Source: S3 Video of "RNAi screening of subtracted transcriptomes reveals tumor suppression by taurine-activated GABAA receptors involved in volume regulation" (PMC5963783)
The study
The authors screened shRNA libraries in mouse embryonic fibroblasts (MEFs) for genes that affect growth without anchorage, then followed up some hits by asking whether GABA A receptors, which are ligand-gated chloride channels, work in these cells.

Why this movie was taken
It is one of a set of time-lapse movies of MEFs under different treatments. The cells are attached DKO MEFs (lacking pRb and p107, without the RAS V12 oncogene), plated on poly-D-lysine-coated glass. They were loaded with calcein-AM, a green fluorescent dye that labels the cytosol, and continuously perfused in a recording chamber. The treatment is muscimol, a specific GABA A receptor agonist (100 µM in the figure legend; the methods print 100 mM). Single panel, green fluorescence. The methods give one image every 25 s; with 121 frames this would be about 50 min, if every image was kept. The frame at which muscimol arrives is not stated, and there is no printed clock or scale bar.

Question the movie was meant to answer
Does the appearance of attached DKO MEFs change during exposure to muscimol, and if so how, when and where?

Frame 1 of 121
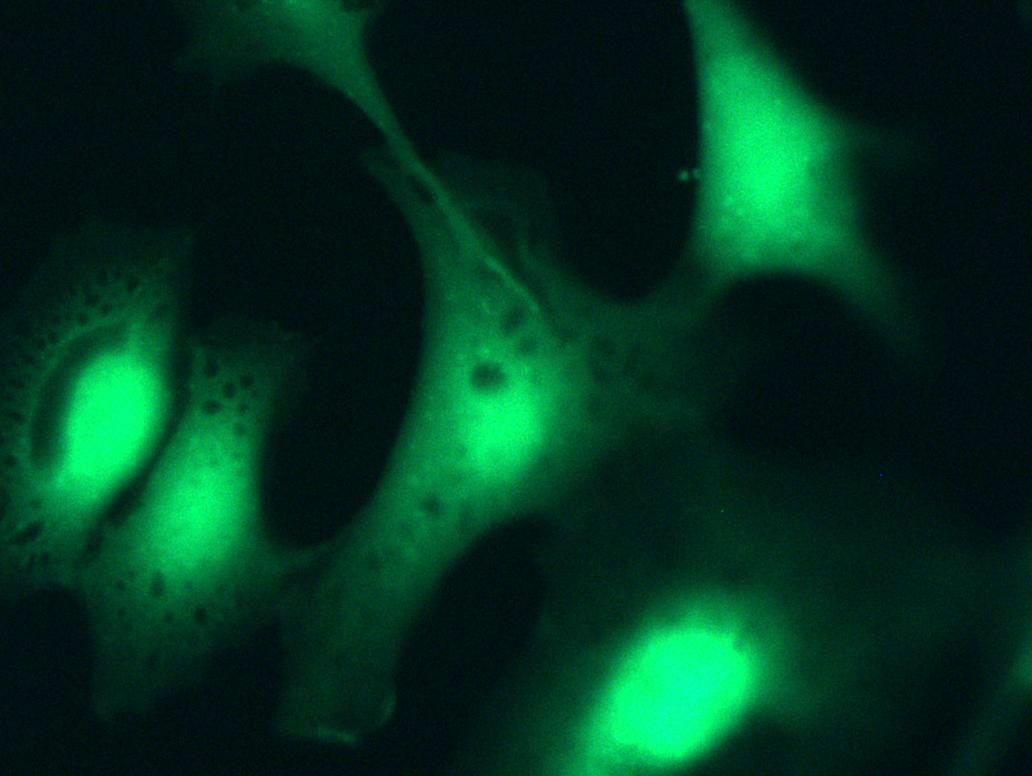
These mouse fibroblasts are alive and adherent, with intact membranes: their esterases cleave calcein-AM to calcein, which stays in the cytosol only while the plasma membrane holds. They lack pRb and p107, so the brakes on their cell cycle are weakened, but without RAS V12 they are not fully transformed. Actin tension working against adhesions to the coated glass stretches them flat, as the concave edges, tapered processes and broad dim lamellae show. Calcein brightness here depends largely on thickness as well as dye load, so the brightest domes mark the thick cell bodies around the nuclei. The very bright cell at the lower edge is probably more rounded or more heavily loaded.

Several cells already contain dye-free, rounded compartments, many in the periphery of the two neighbouring cells at left and a larger one beside the central cell's nucleus. These are probably vacuoles or swollen endosomes, though lipid droplets or gaps through thin lamellae could also exclude dye.

Muscimol would open any functional GABA A receptors. Chloride would then flow down its electrochemical gradient, and depending on direction and accompanying cations, water could follow and alter volume or compartments. Whether the drug has arrived is unknown, so this frame serves as the starting reference, not necessarily an untreated baseline.

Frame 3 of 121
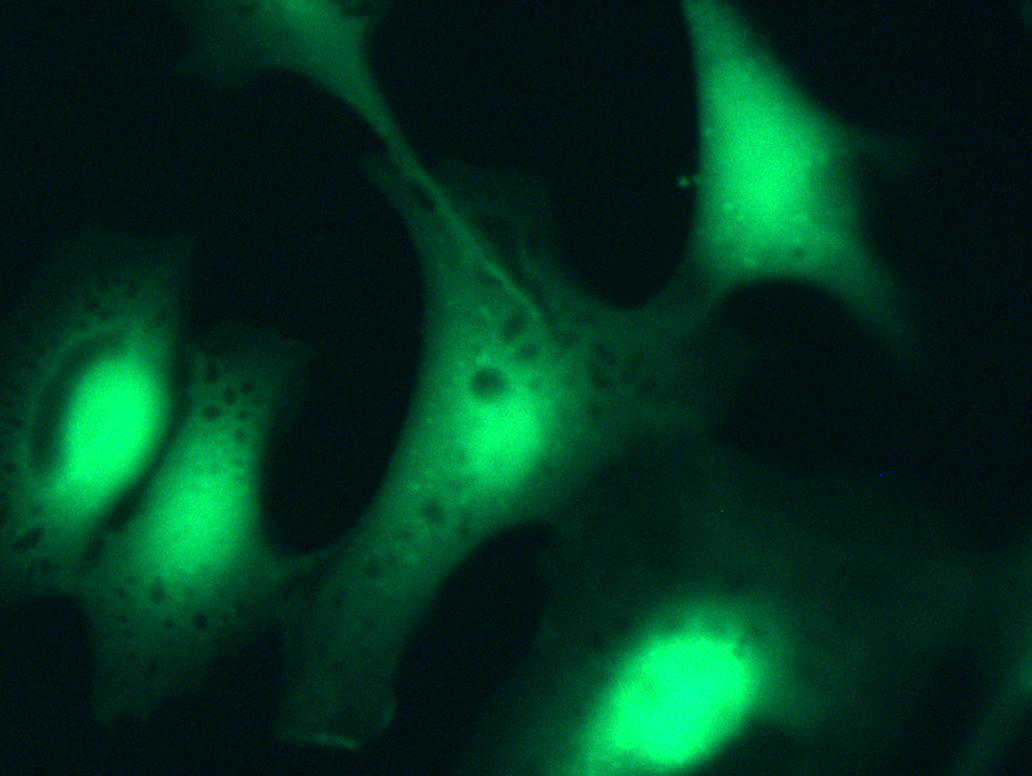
The fibroblasts hold their spread shape over this interval (roughly 50 s if no images were dropped). Their concave edges, tapered processes and contacts with neighbours are preserved, so adhesion and cortical tension appear balanced. Their cell bodies keep their calcein, so there is no sign of membrane leakage, and no cell visibly swells, shrinks or blebs.

The compartments look different mainly because the focal plane shifted: those in the far-left cell's thin periphery blur while those in the central cell sharpen, so neither vacuole loss nor formation can be inferred. The central cell's large perinuclear compartment now has a clean, round outline and a dim rather than black interior. That fits a vacuole or droplet with dyed cytoplasm above or below it, and argues against a gap through the cell there. Bright puncta, clearer in the upper-right cell, may be endolysosomes or other organelles that trapped calcein.

Nothing yet points to a muscimol response; the drug may not have arrived, or any chloride flux may be too small to alter volume visibly.

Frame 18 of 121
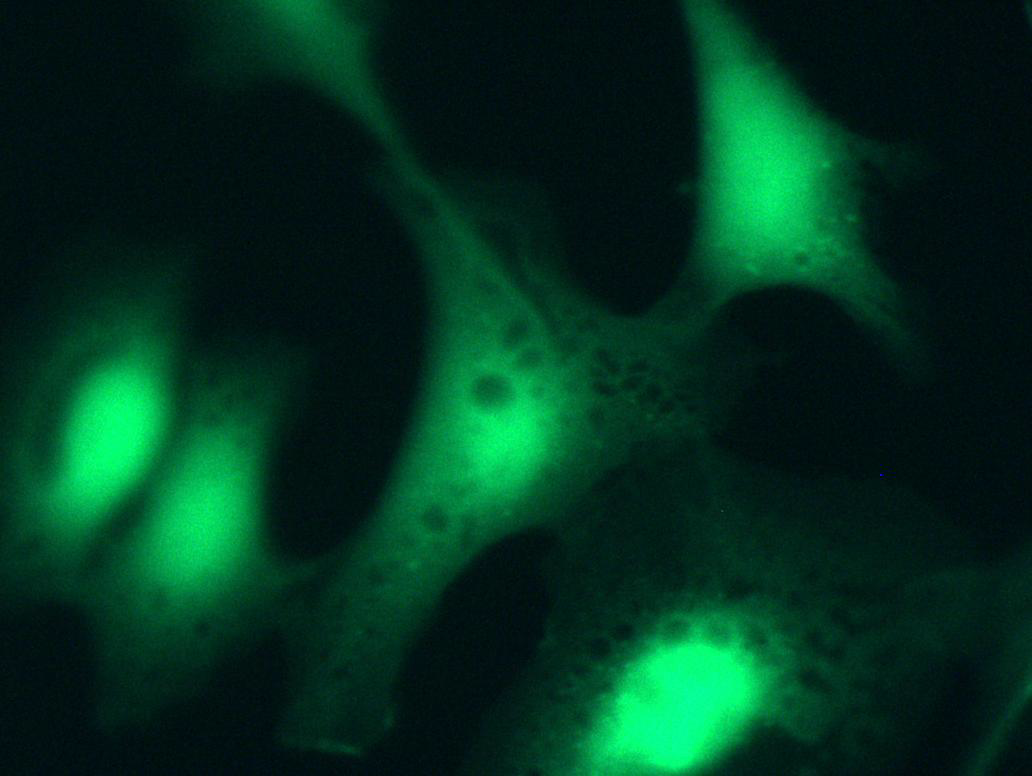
The fibroblasts stay spread and retain their calcein for roughly six more minutes (if no images were dropped). Tapered processes, concave edges and cell contacts persist, so adhesion and cortical tension still appear balanced, and there is no sign of gross swelling, retraction or membrane failure.

The lower cell gradually reveals many rounded, dye-excluding compartments around its thick perinuclear cytoplasm, and those in the central cell's right-hand arm become distinct. Osmotic swelling of endosomes or vacuoles could do this, but compartments in the left cells fade over the same period, which fits a tilted or drifting focal plane. New vacuole formation is therefore unproven. The central cell's large compartment keeps its place beside the nucleus without clear growth, so it is not a short-lived vesicle.

One correction: the lower cell is not rounded; its broad, thin lamella shows a well-spread cell with a thick or heavily loaded centre. A muscimol effect still cannot be assigned.

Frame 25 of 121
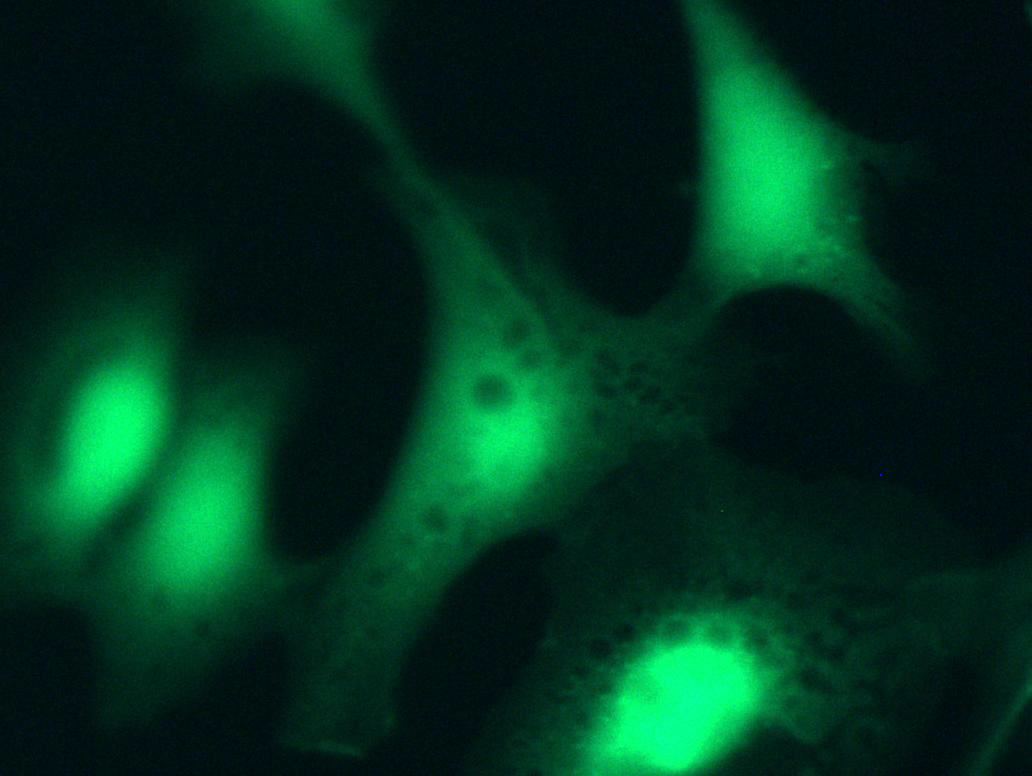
The fibroblasts remain in a steady state for about three more minutes (if no images were dropped). They keep their calcein, concave edges and slender contacts, so the membrane barrier and the balance between adhesion and tension still hold. No cell body visibly rounds, swells or shrinks.

The dye-excluding compartments persist too. The central cell's large perinuclear one keeps its place while its rim blurs, and those around the lower cell's thick centre remain as a crowded ring. This persistence favours stable vacuoles or droplets over rapidly recycling endosomes. In the central cell's right-hand arm, the small compartments keep the same pattern and spacing, with no fusion or growth, so they are probably held in place by surrounding cytoskeleton or crowded cytoplasm. The left pair's compartments and the upper-right cell's puncta soften slightly, consistent with continuing focal drift.

If muscimol is already present, it has not yet caused a visible volume change. That does not exclude receptor opening: chloride near equilibrium, or lacking an accompanying cation flux, would move little water.

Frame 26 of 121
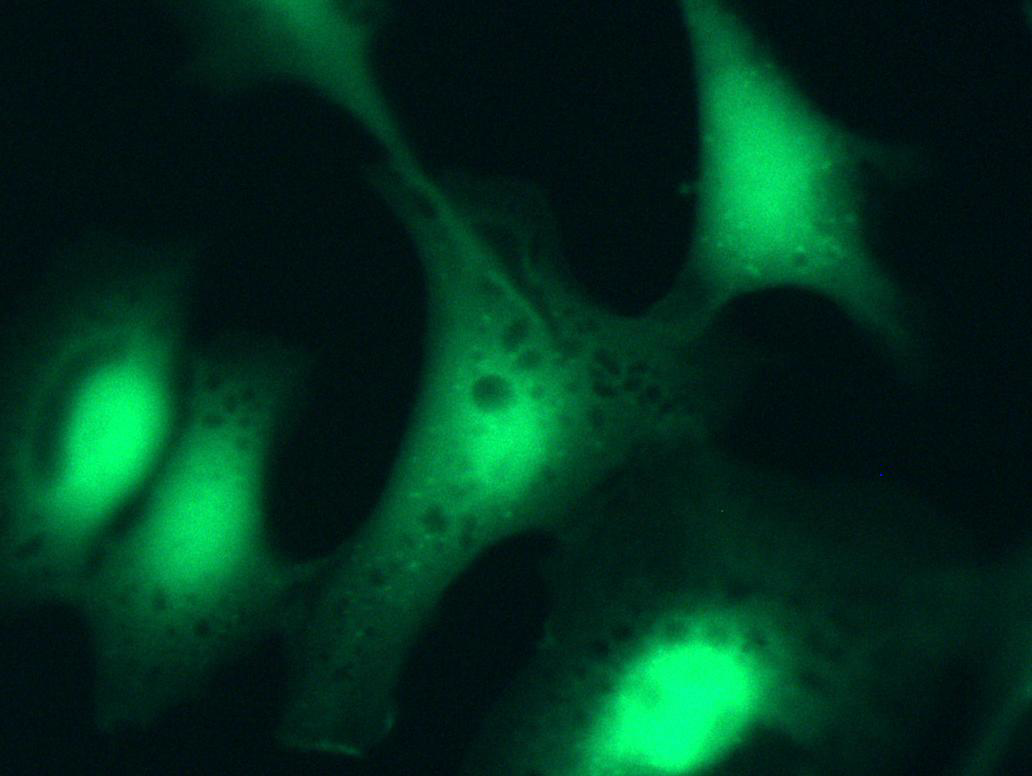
The fibroblasts do not change state in this single step (about 25 s if no images were dropped). They keep their outlines, contacts and calcein, so volume and membrane integrity look unaltered.

The abrupt differences inside them come from refocusing. Dye-excluding compartments return in the thin ends of the left pair, while the lower cell's ring of compartments blurs. The left cells therefore probably kept their vacuoles or droplets throughout, since building a whole cluster within one interval while another cell loses its own is unlikely. The opposite shifts also suggest that the lower cell's earlier apparent vacuolation was largely focal.

The central cell's large perinuclear compartment is sharper but no bigger, so it is not swelling. Bright puncta now show along its lower arm as well as in the upper-right cell. They are probably endolysosomes or mitochondria that accumulated calcein, and thus a general feature of these fibroblasts. No muscimol response can be read from this step.

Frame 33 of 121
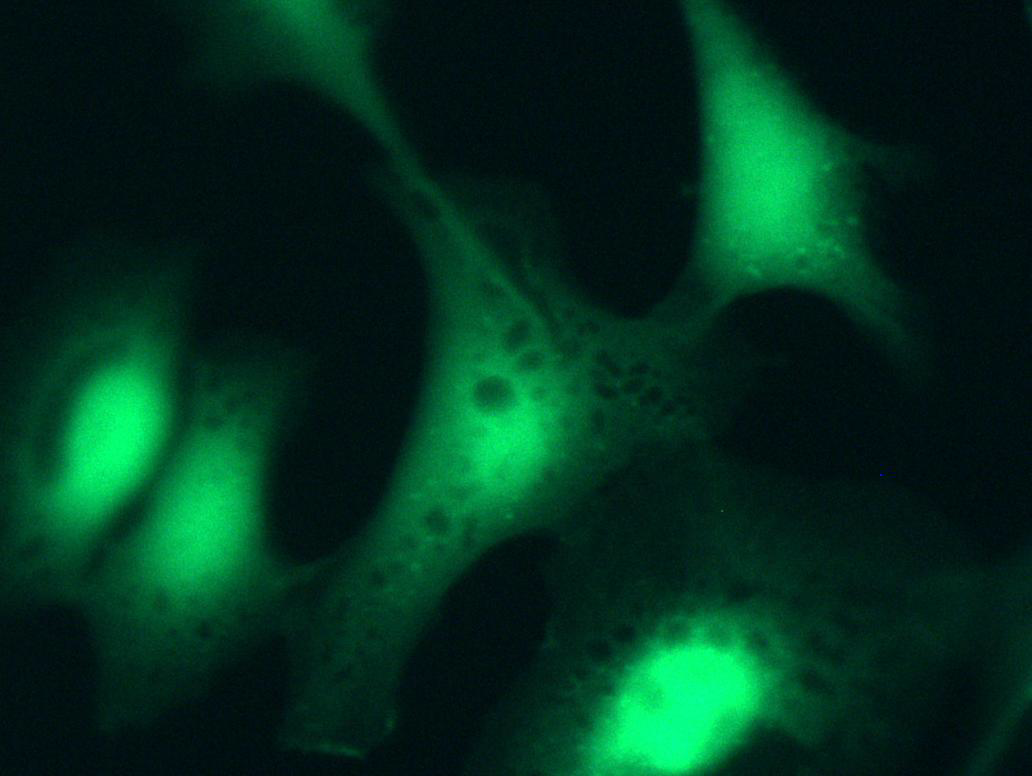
The fibroblasts hold their volume and attachment for roughly three more minutes (if no images were dropped). They keep their calcein, concave edges and intercellular contacts, and no cell body rounds, swells or retracts.

Inside the central cell, the large perinuclear compartment stays put and does not enlarge. The small ones in the right-hand arm also keep their arrangement, although those toward the arm's thin end become somewhat more distinct as focus drifts. Free vesicles would be expected to wander or be carried by motors over this time, so these compartments are probably anchored or caged by the cytoplasm around them. No fusion or budding is seen.

The left pair's compartments gradually soften while the lower cell's ring becomes clearer again, reversing the last refocusing. This supports the view that both cells keep their compartments and that focus governs how many are seen. If muscimol has arrived, it has produced neither a clear volume change nor demonstrable new vacuoles so far.

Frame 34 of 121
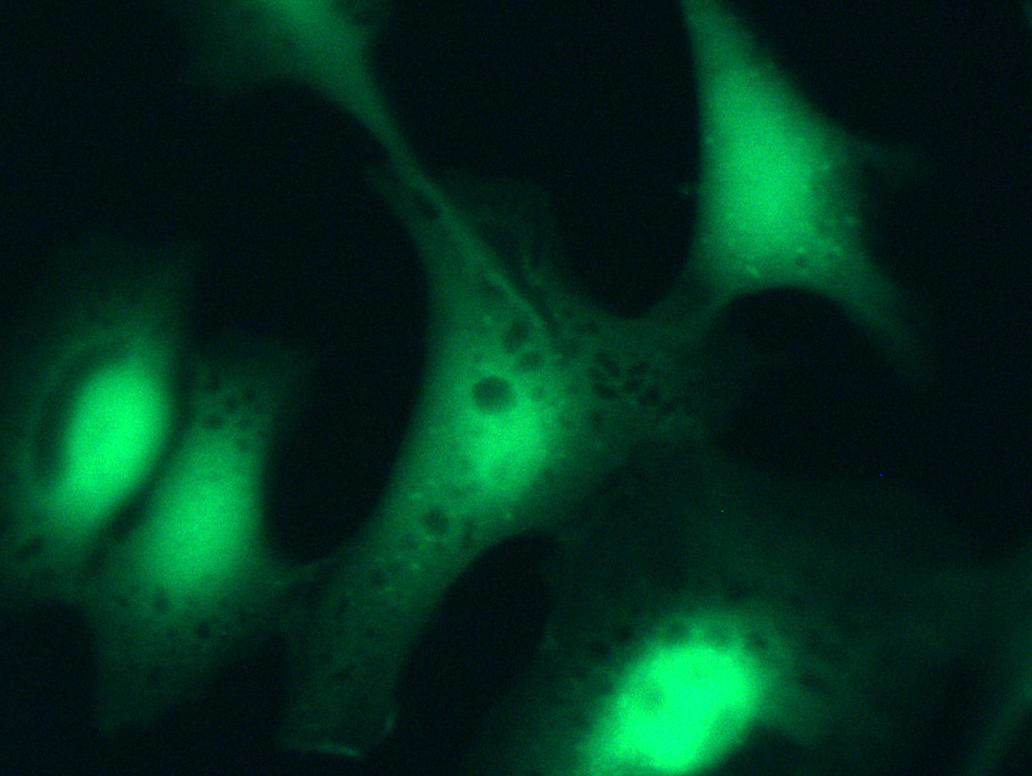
The fibroblasts stay in the same state over this single step (about 25 s if no images were dropped): they keep their concave edges and contacts, and none rounds, swells or retracts. As at the earlier refocus, the left pair's peripheral compartments reappear at both ends of the inner cell while the lower cell's ring blurs. The same compartments returning together point to lasting vacuoles or droplets, not a new burst of vacuolation.

The central cell's large compartment has a crisper rim at unchanged size. In its right-hand arm, the small compartments hold their arrangement, separated by thin bridges of dyed cytoplasm, and only those toward the thin end fade with focus. A narrow ridge continuing from the upper cell's process is sharper too, probably a process lying over the central cell or a cytoplasmic fold.

Cells right across the field lose about 4% of their calcein signal in this one step, against 0.1-0.2% in a typical interval. A loss this even points to extra light exposure or a skipped stretch of time during refocusing, not to one cell's membrane leaking. A muscimol response still cannot be identified.

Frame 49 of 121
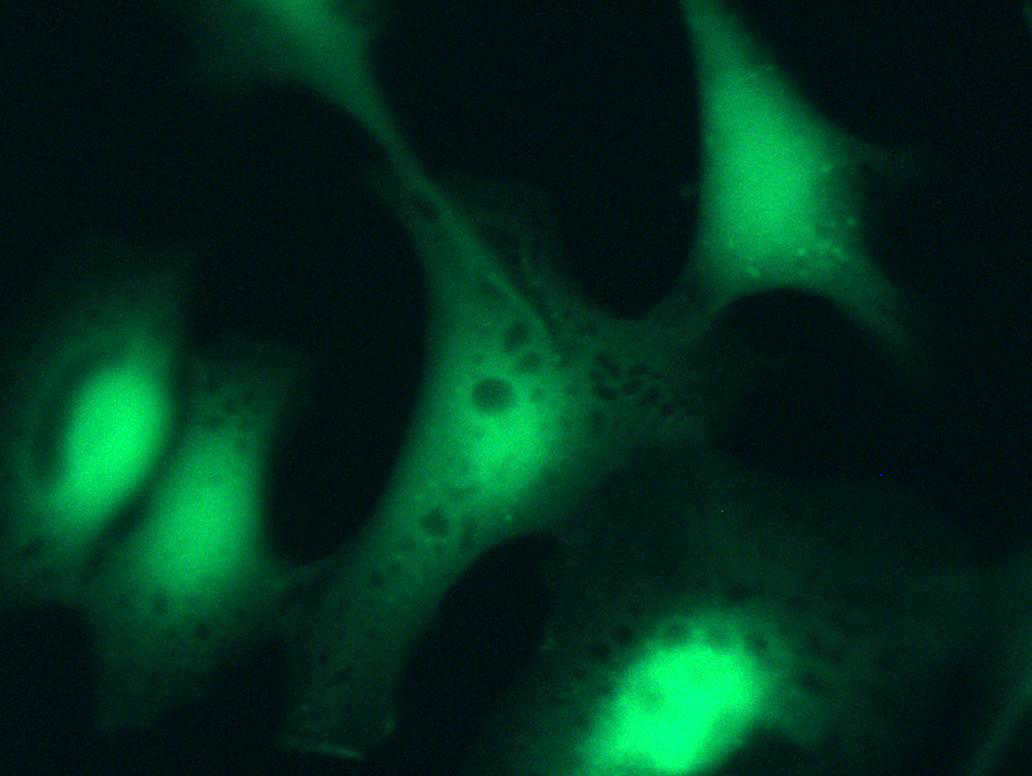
The fibroblasts keep their volume and attachment for about six more minutes (if no images were dropped). They retain calcein, and their concave edges and contacts do not visibly move, so any chloride flux has not produced detectable net water movement.

Inside the central cell, the right-hand arm's compartments keep the same arrangement throughout, with thin bridges of dyed cytoplasm between neighbours. The grouping is therefore real, and the compartments are held nearly immobile relative to one another, with no fusion. The large perinuclear compartment and the two smaller ones beside it keep their sizes, arguing against progressive osmotic swelling there.

In the upper-right cell, the main bright puncta along the lower right flank also stay in place relative to the cell. In other cells, endolysosomes often travel along microtubules over such a time, so these organelles are probably tethered or confined. Puncta fade in the central cell's lower arm, most simply through focus. None of this can be assigned to muscimol.

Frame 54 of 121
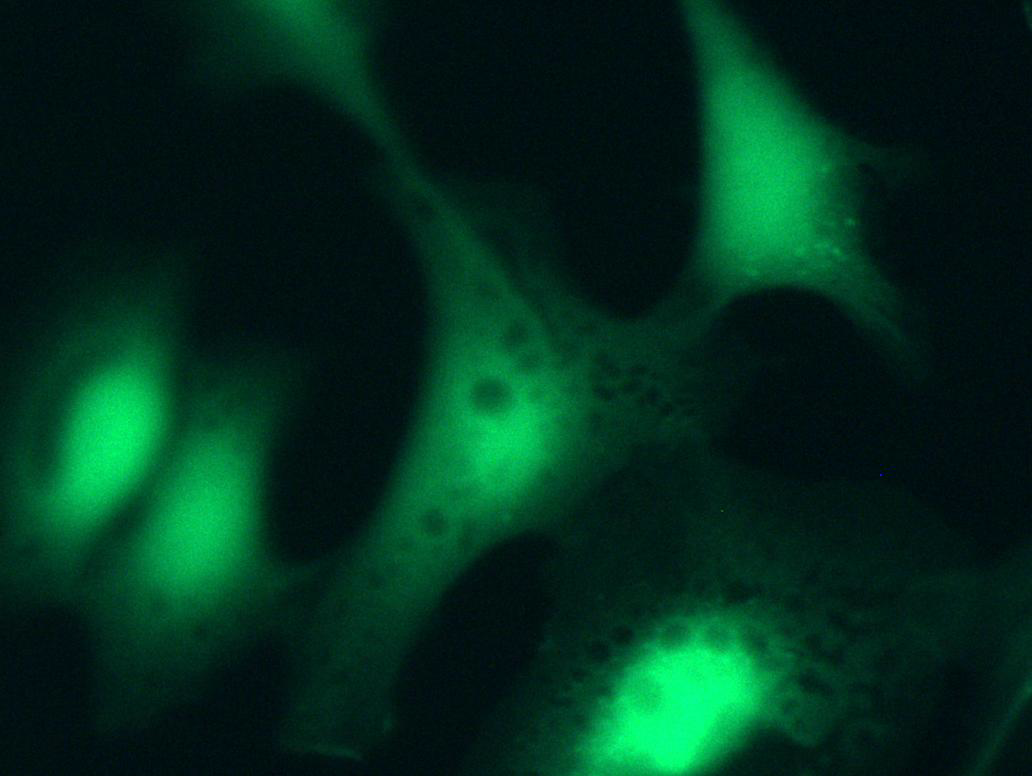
The fibroblasts hold steady for about two more minutes (if no images were dropped): they keep their calcein, concave edges and contacts, and no cell body swells, shrinks or retracts.

Their compartments again sort by focal plane. The left pair's peripheral ones fade within the first couple of intervals and stay blurred, while the lower cell's ring sharpens, extending into the thin cytoplasm on its right. This repeats the earlier drift, so the lower cell is probably not making new vacuoles, although modest growth there cannot be excluded.

The central cell's large perinuclear compartment blurs without clear enlargement. In its right-hand arm, the small compartments look fainter and narrower, but each keeps its place in the cluster, so defocus explains the change better than transport or cytoplasmic flow. The upper-right cell keeps puncta along its right flank in the same positions, consistent with lasting, confined organelles.

No change can be assigned to muscimol.

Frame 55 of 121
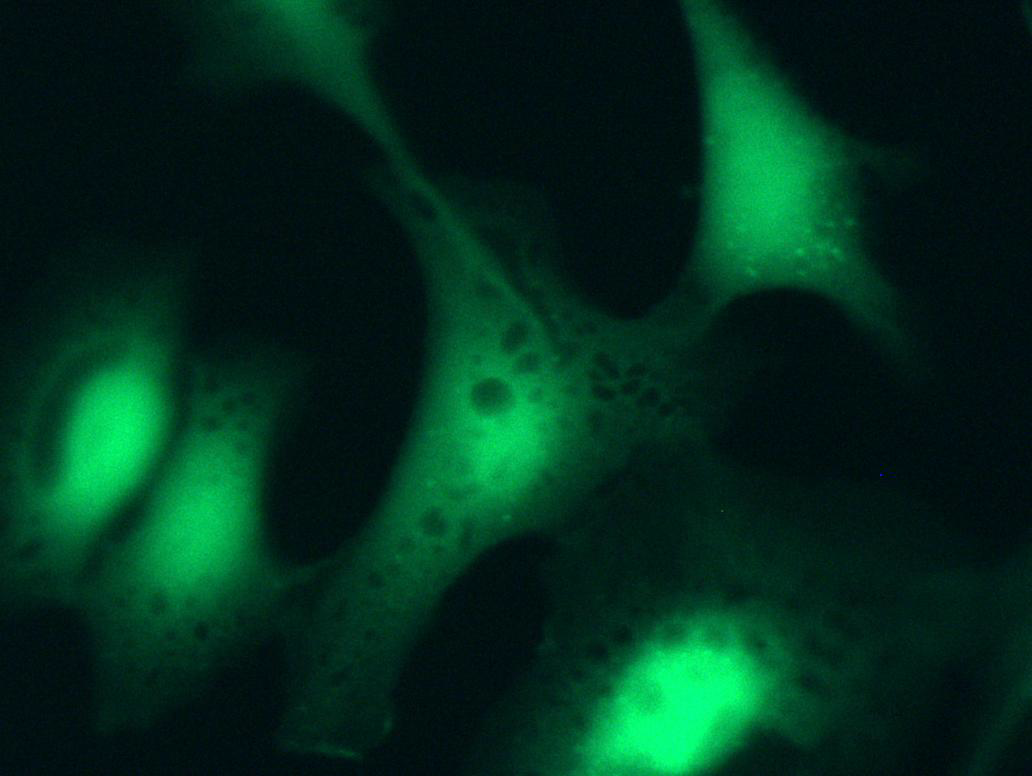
The fibroblasts do not change state in this single step (about 25 s if no images were dropped). They keep their calcein, concave edges and contacts, and no cell body swells, shrinks or retracts, so neither membrane leakage nor net water movement is evident.

Their compartments reappear in the pattern of the earlier refocusing steps. The inner left cell shows its peripheral ones at both ends again, while the lower cell's ring blurs. This recurrence strengthens the case for lasting vacuoles or droplets that outlive each focal drift.

In the central cell, the large perinuclear compartment regains a crisp rim at unchanged size. The right-hand arm's compartments are again broad, closely packed and divided by thin bridges of dyed cytoplasm, in the same arrangement as before the drift, which confirms that defocus alone had narrowed them. Their slightly angular outlines may reflect crowding, but no fusion is visible.

Nothing here can be assigned to muscimol.

